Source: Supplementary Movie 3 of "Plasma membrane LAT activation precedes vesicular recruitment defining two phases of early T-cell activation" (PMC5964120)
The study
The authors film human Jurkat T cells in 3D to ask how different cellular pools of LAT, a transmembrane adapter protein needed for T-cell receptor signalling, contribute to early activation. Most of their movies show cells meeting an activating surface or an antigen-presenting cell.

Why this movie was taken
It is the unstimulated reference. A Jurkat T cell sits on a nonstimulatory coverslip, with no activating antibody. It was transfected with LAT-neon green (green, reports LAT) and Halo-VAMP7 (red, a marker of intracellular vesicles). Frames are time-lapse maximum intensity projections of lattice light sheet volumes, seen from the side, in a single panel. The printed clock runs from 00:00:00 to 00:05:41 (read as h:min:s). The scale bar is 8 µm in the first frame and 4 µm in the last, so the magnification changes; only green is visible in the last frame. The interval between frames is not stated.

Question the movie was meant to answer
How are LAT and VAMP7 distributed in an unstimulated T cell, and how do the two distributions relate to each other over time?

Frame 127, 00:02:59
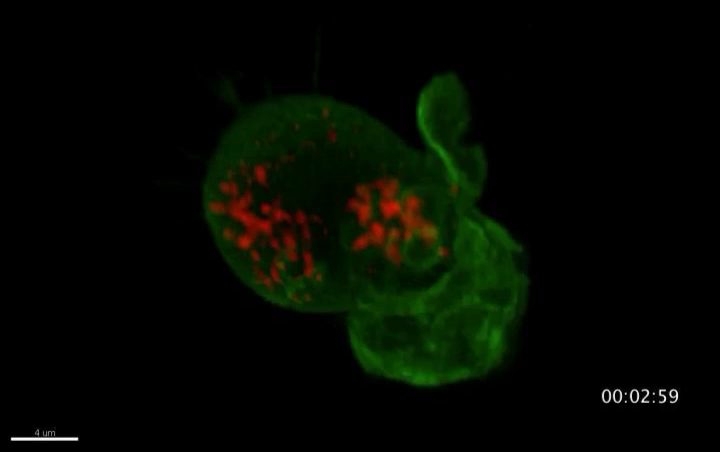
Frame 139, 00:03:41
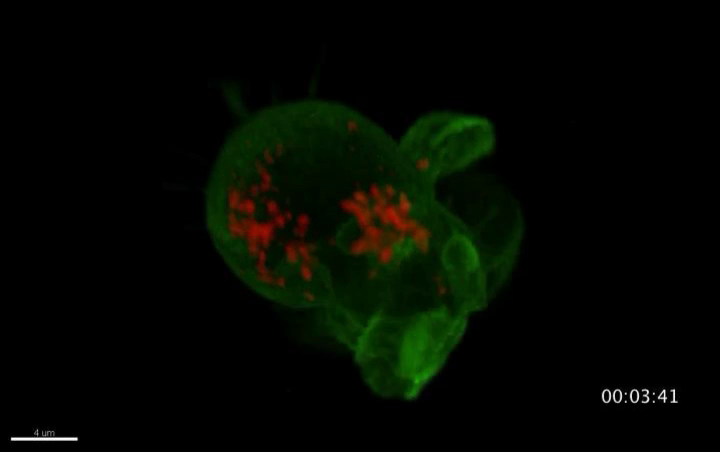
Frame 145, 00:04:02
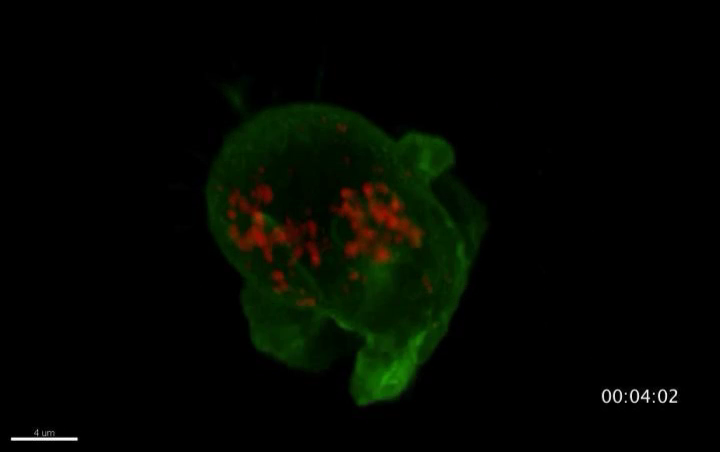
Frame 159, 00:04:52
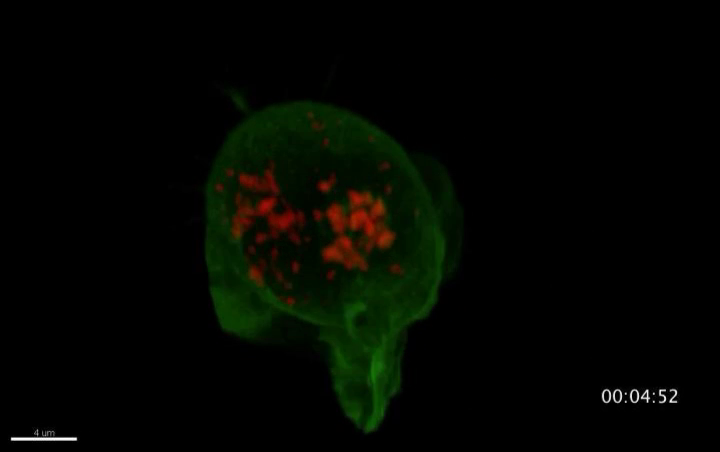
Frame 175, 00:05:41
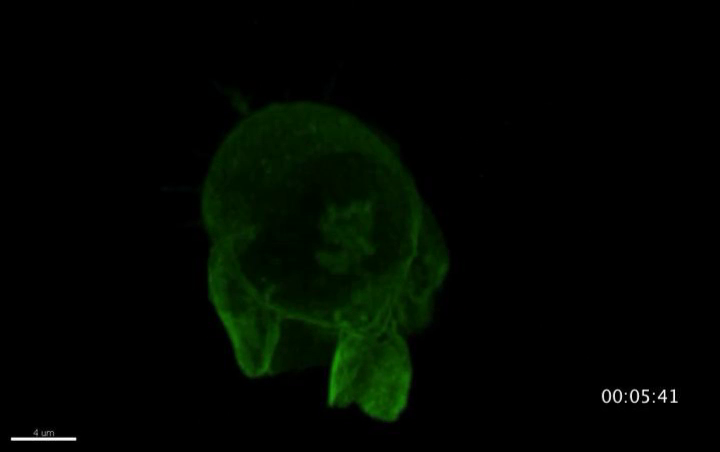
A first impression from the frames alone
Only one of the cell's two VAMP7 groups has a matching LAT pool. Seen: LAT stands out over the compact group from about 04:45. At 05:41, when VAMP7 is no longer displayed, a gapped LAT patch of the same shape remains there, about 70% above its surroundings by the notes' measurement. No comparable patch lies over the smooth lobe's vesicles. Inference: the resting cell may keep two spatially separate VAMP7 compartments, with the internal LAT pool at only one. Known: VAMP7 occurs on late endosomes/lysosomes as well as other endosomal and secretory membranes, so two compartments are plausible. Averaging VAMP7-LAT overlap over the whole cell would hide this split. LAT in neighbouring Golgi or recycling membrane, rather than in the VAMP7 vesicles themselves, would look the same in projection.

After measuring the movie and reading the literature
One of two vesicle groups shows matching LAT
In the one resting T cell filmed, only one of two clumps of vesicles carrying the marker VAMP7 shows a clear matching store of the signalling protein LAT, which the paper itself already reports in its text and a supplementary figure.

What cannot be tested comes first. The movie gives one resting cell, projections only, no organelle markers and no single-label controls. It cannot show whether LAT is inside the VAMP7 vesicles or what the two vesicle groups are.

Within those limits the first reader saw correctly. At clock 05:41 the red channel is removed and the cell is shown in green to the end. Over the compact group LAT is 36.1 against 16.9 around it, and its pattern follows VAMP7 (r = 0.65), with zero displacement the best of 441. Over the scattered group LAT is 22.2 against 25.0, with no match (r = -0.16). At equal red brightness the difference remains, 36.9 against 18.6, so bleed-through is unlikely. By object, 3 of 6 compact objects and 0 of 10 scattered ones exceed their surroundings by 40%; the three failing compact objects are tiny.

A maximum projection can hide dim signal behind bright membrane, so I added artificial LAT to the scattered vesicles. LAT equal to the compact group would have given a ratio of 1.39 and r = 0.43, far from what is seen. Half that level would have been missed. The sound claim is 'clearly more LAT at one group', not 'LAT at only one'. Two scattered objects on dark background are slightly raised (1.13, 1.14), and one on bright membrane cannot be judged.

Other measurements weaken the timing and generality. Before frame 157 the compact group barely exceeds its surroundings (0.90-1.16), because ruffles are bright there; the patch is unmasked by their departure, as green over the group was already about 27-34. Rotated views do not help. Among three stimulated-cell movies, Movie 4 has one group ahead of the other in 11 of 11 frames, but above its own surroundings by more than 10% in only 5. Movies 7 and 27 have no clear two-group layout by eye.

The paper states the result: VAMP7 'in two distinct pools', with vesicular LAT overlapping 'partially with one of these pools in unstimulated cells', citing this movie. Supplementary Figure 2a arrows it in LAT-only panels at six times, though by eye the patch is faint in several. Fig. 3b names Pools 1 and 2, and the authors think the LAT-positive pool is MTOC-associated.

The nearest other paper opened, PMC6599081, suggests biochemically that LAT vesicles may be enriched in a modified VAMP7 pool. What is left as new is only the numbers. The finding is real in this cell, published, and of low interest.

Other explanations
1. Bleed-through or video colour mixing: patch persists with red off and equally red scattered vesicles lack it. About 3%. Single-label control not available.
2. Overlying ruffle: patch copies the gapped VAMP7 shape, zero shift 1st of 441. About 4%. Against me: at frames 100 and 127 ruffle does overlie or adjoin the group, and in Supplementary Figure 2a the LAT-only patch is hard to tell from ruffles by eye in several of the six panels.
3. Equal LAT in both, scattered one masked: the spike-in says equal LAT would give ratio 1.39, observed 0.89. About 4%, assuming a true maximum projection and linear display. LAT at up to about half the compact level is not excluded.
4. LAT in neighbouring Golgi or recycling membrane rather than in VAMP7 vesicles: not excluded, about 40% for part of the signal. PMC6599081 says internal LAT is mainly in recycling compartments and overlaps GMAP210 only inconspicuously at rest, which favours recycling over cis-Golgi membrane.
5. Overexpression exaggerates the split: untested.

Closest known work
PMC5964120 (opened): nearest, same finding from the same movie. Left as new: only the numbers (ratios, object counts, detection limit), not a biological result.
PMC6599081 (opened in part): LAT vesicles carry VAMP7 and are tethered to the Golgi by GMAP210; its authors suggest LAT vesicles may be enriched in a modified pool of VAMP7 (two Western-blot bands). Same idea of a VAMP7 subset with LAT; differs in being biochemical, with no two groups shown in a living resting cell in the passages read.
PMC7916135 (opened in part): LAT spots move with VAMP7 and GMAP210 but overlap little with Rab6 on activation; differs in question and state.

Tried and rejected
Merged frames: compression prints the red pattern into green, so the main numbers use green-only frames. LAT recruitment at frame 157: rejected, since green over the group is similar earlier and the ring darkens. Rotated views at clock 00:00:00 (frames 35-75) as a second angle: uninformative, ruffles and red imprint hide the group. Movie 4 as a clean replicate: rejected (above its ring by over 10% in only 5 of 11 frames). 'No LAT' in the scattered group: rejected, because the spike-in cannot detect half the compact level. Objects at y > 380 in a check are clock digits.

